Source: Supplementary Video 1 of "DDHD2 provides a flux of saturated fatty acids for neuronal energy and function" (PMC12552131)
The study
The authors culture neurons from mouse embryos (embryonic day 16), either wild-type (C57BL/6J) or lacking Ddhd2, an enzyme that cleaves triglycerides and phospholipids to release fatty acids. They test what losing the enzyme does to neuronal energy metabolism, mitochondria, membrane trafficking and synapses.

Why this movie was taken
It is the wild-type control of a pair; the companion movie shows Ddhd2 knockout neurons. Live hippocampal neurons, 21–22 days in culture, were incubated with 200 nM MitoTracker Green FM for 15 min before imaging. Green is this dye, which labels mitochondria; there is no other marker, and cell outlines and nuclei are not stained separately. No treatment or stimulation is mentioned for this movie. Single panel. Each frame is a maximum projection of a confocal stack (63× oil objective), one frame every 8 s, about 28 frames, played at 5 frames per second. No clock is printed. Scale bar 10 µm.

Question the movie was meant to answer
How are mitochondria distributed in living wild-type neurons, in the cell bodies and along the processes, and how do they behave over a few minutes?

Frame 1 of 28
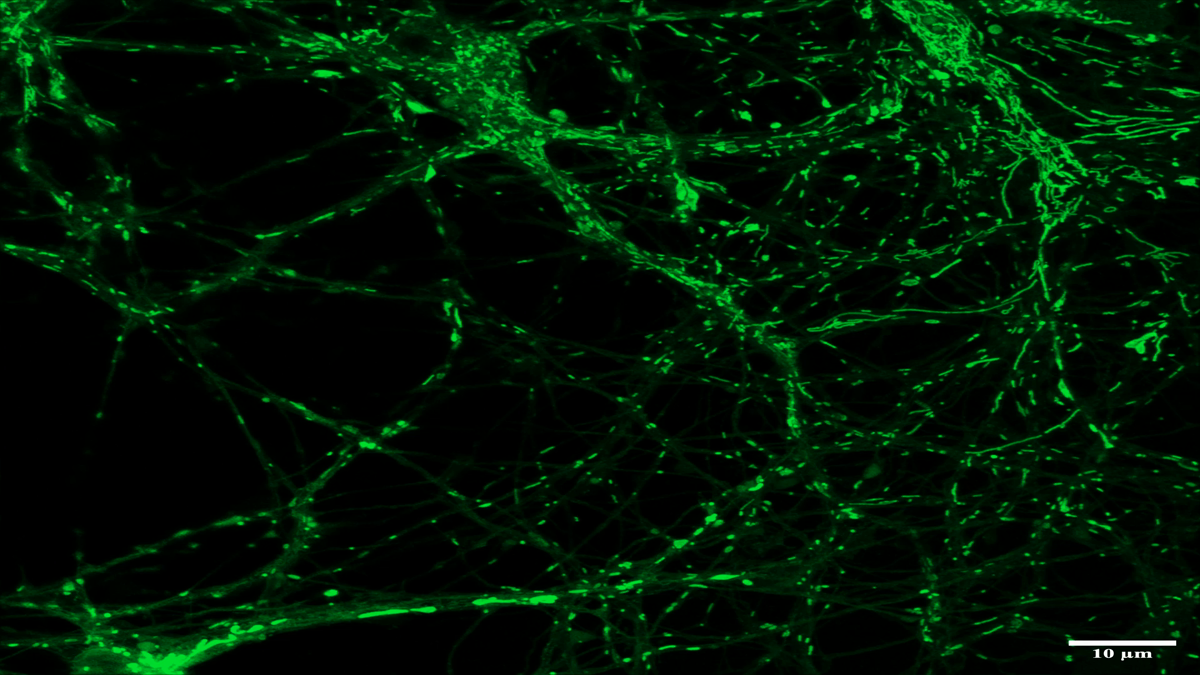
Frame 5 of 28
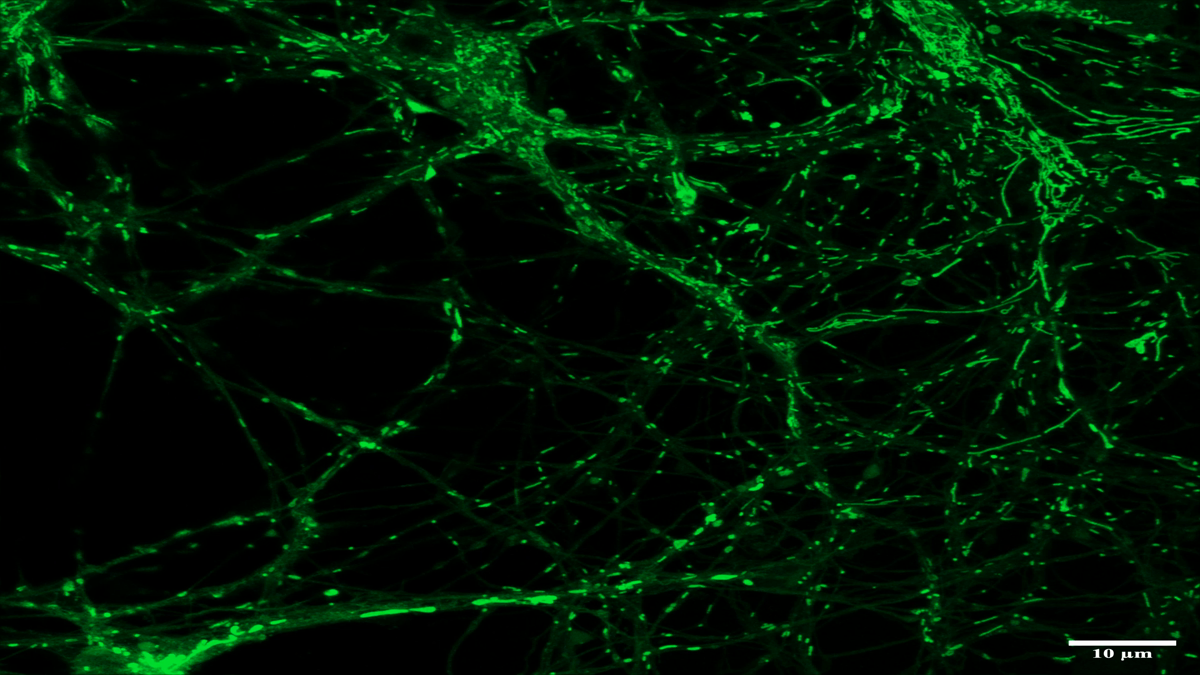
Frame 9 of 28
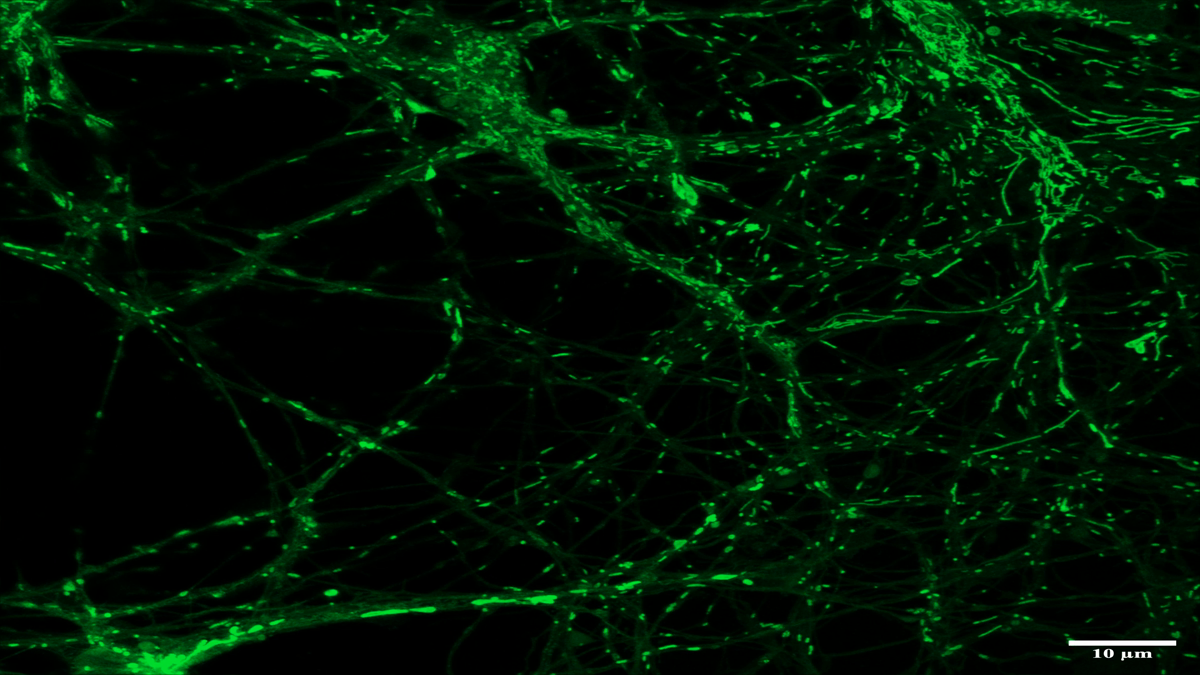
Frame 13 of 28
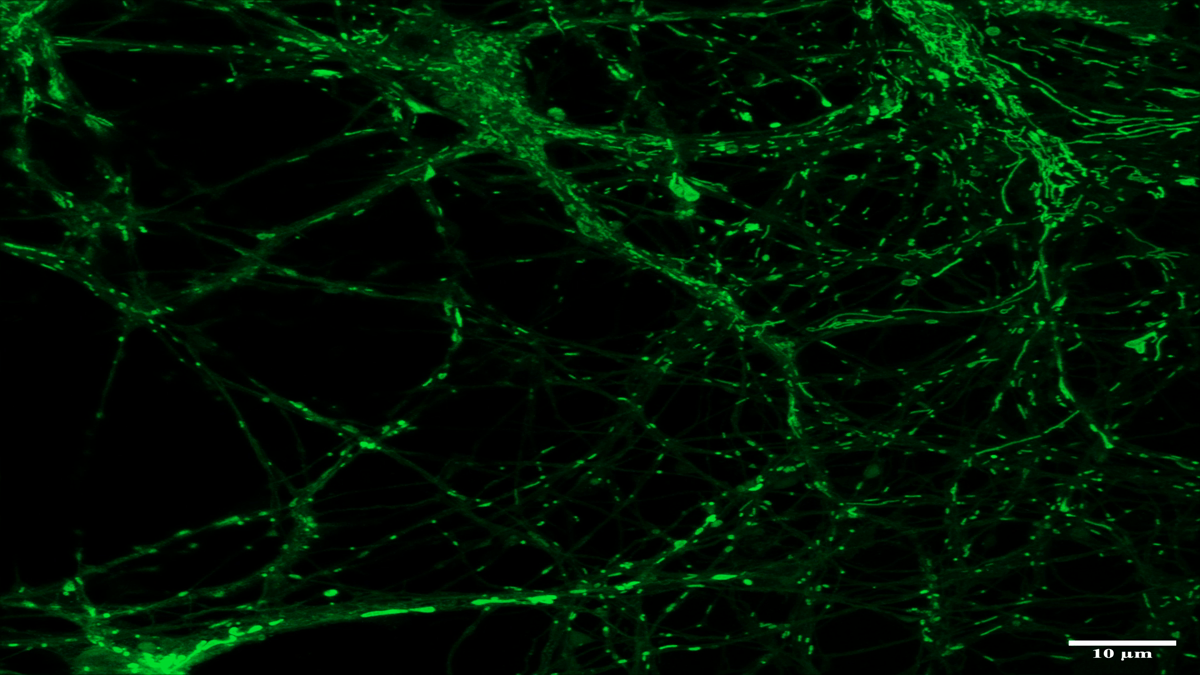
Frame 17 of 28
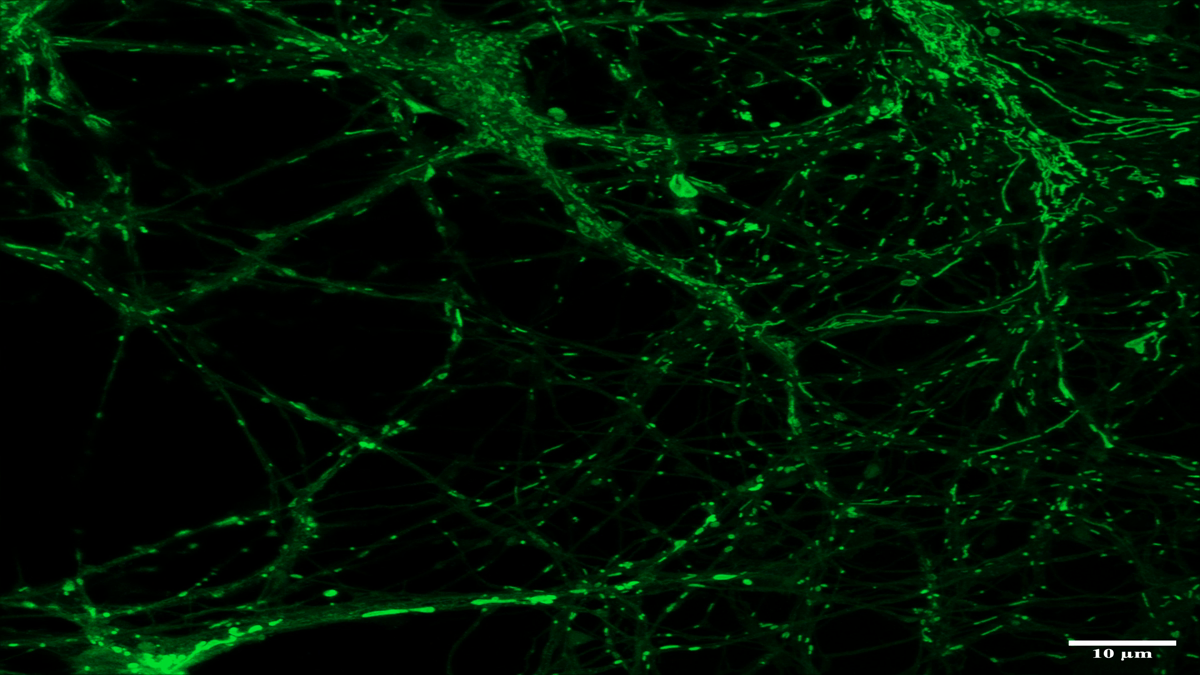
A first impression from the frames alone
A mitochondria-packed swelling rounds up and draws out while its neighbours stay anchored. Seen: the cluster goes from a lumpy mass to a compact, rounded bulb (about frames 11-17), then to a tapered, two-limbed bundle (18-22), then to a bulb on a thin neck (25-28). The notes measure about 5, 4 and 5.8 µm length at successive stages. Mitochondria in the thick process a few micrometres away hardly move, so stage drift or whole-field sway does not explain it. Inference: the compartment itself is motile or under changing tension. It could be a late growth cone, a retraction bulb, an axonal swelling or a glial process. The background predicts nothing like this in a mature wild-type culture, and such swellings would matter when counting abnormalities in the knockout.

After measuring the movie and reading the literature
A restless mitochondria-packed bulb in a healthy neuron culture
In one wild-type nerve-cell culture, one tight cluster of mitochondria, about 3-4 micrometres long, keeps rearranging for nearly four minutes while mitochondria beside it stay almost still, which resembles the cluster described in growing nerve tips, although the movie cannot prove that identity.

What cannot be decided comes first. Without a membrane or cytoskeletal label, or the z-stacks, neither the identity of this bulb nor the cause of its movement can be tested. What is seen is one object in one field.

It is a bright knot of mitochondria just below a thick dendrite, and it does change shape while neighbours stay put. The field does not drift (<=0.2 pixel) and the knot is not clipped. From first to last frame the nearby dendrite correlates 0.95, the knot 0.62; the best shift and rotation raise it only to 0.82, and an affine fit does no better. It ranks as the least rigid of 20 compact clusters in the field, but only by 0.001, ahead of clusters in cell bodies and dendrites. It is not unique in its restlessness.

The first reader's sequence holds, the lengths do not: about 4.3 µm at the start, 2.8 at frames 17-18, 3.9 at the end, not 5, 4 and 5.8. Nor is cell outline what is seen. 'Rounding' is two rods shortening into the mass, 'two limbs' is a mitochondrial loop, and the 'thin neck' is a single wavy mitochondrion in a stalk whose haze was there from frame 1. Brightness is nearly steady, so this is mostly rearrangement. 'A swelling that draws out' is not shown; the front edge shifts back about 0.8 µm, no more than it fluctuates.

The likeliest reading (about 50%) is a growth cone or similar ending: stalk, packed loop, and a dim front zone with small mitochondria. A test for an ending supports it: haze is 57-63 in the front zone and 5-12 beyond. Against it, nothing advances, and a mitochondrion runs on past the bulb in frames 8-12, so a swelling on a continuing process remains (about 30%).

The knockout movie has four loosely similar clusters by eye, but automatic selection found only one, and none has the same arrangement. No comparison of genotypes is possible.

The source paper uses the videos for somatic dye intensity; I found no mention of such a body in the passages read or in Figs 3, 6, 8 and Extended Data Fig. 1. The nearest paper, PMC6751374, shows a main cluster with small pioneering clusters near the leading edge in zebrafish growth cones. What remains new is one example in a mature culture and its looping shape. I score it low: real, modest and of a known kind.

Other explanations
1. Swelling (varicosity or branch point) on a continuing process, mitochondria jostling inside: about 30%. For: the mitochondrion leaving below in f8-12; knockout clusters without a clear front zone. Against: it enters from about 2 µm left of the stalk, suggesting a separate axon; haze drops sharply beyond the bulb.
2. Retraction bulb or dystrophic end: about 10%. For: compact, bright, slight recoil. Against: no debris, small mitochondria stay in front, no sustained retraction.
3. Glial process or microglia: about 5%. Against: GFAP-positive cells 0.20% of DAPI in wild-type Ara-C cultures; microglia not assessed there.
4. Rigid cluster tilting or shifting through focus: about 5%. For: z-stacks unavailable; apparent in-plane turn of about 25-35 deg. Against: affine fit stays at 0.82 v 0.94-0.97 in four controls and 0.87 in the second looped cluster; rods merge and loops open in sequence. An affine fit tests only flat bodies.
Excluded as main causes: stage drift, clipping, repeated frames.

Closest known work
NEAREST: PMC6751374 (opened, passages): zebrafish retinal growth cones in vivo, a main mitochondrial cluster in the central area and small 'pioneering' clusters near the leading edge, changing position with pausing and advance. Same: main cluster plus small ones in front, dynamic over minutes. Differs: young growing axons with membrane and actin labels. What is left as new: only the setting (one example, 21-22-day mouse hippocampal culture) and the looped, condensing shape.
PMC9406316 (opened, passages): varicosities of cultured CNS axons often hold mitochondria and may be reversible. Differs: mechanical induction or fixed tomograms.
PMC13131547 (opened, passages): model of mitochondrial jams swelling axons. Differs: simulation.
PMC8209475 (opening only): mitochondria fragment in injured corticospinal axons; injury, not spontaneous.
PMC3823856 (opening only): docked mitochondria as markers of growth-cone microtubule movement in Drosophila.

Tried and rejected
Drift, clipping, repeated frames: not the cause. Rigid and affine fits: do not explain the change. Results against the reading: the bulb is first of 20 compact clusters but by 0.001 only; somatic patches are less correlated at longer lags; 3 of 4 knockout bodies picked by eye were not found by the automatic selection, and at threshold 110 only 1 knockout cluster was found at all, so the knockout comparison is weak. Knockout patches outside the chosen bodies are as variable (e.g. 852,382 at 0.74). Hole count unstable between thresholds. Neck width at one row, 0-7 px, tracks the presence of a mitochondrion and not the cell. Falling haze area (585 to 379 px) was uncorrected for bleaching. Counting bodies per genotype: rejected, one field each.

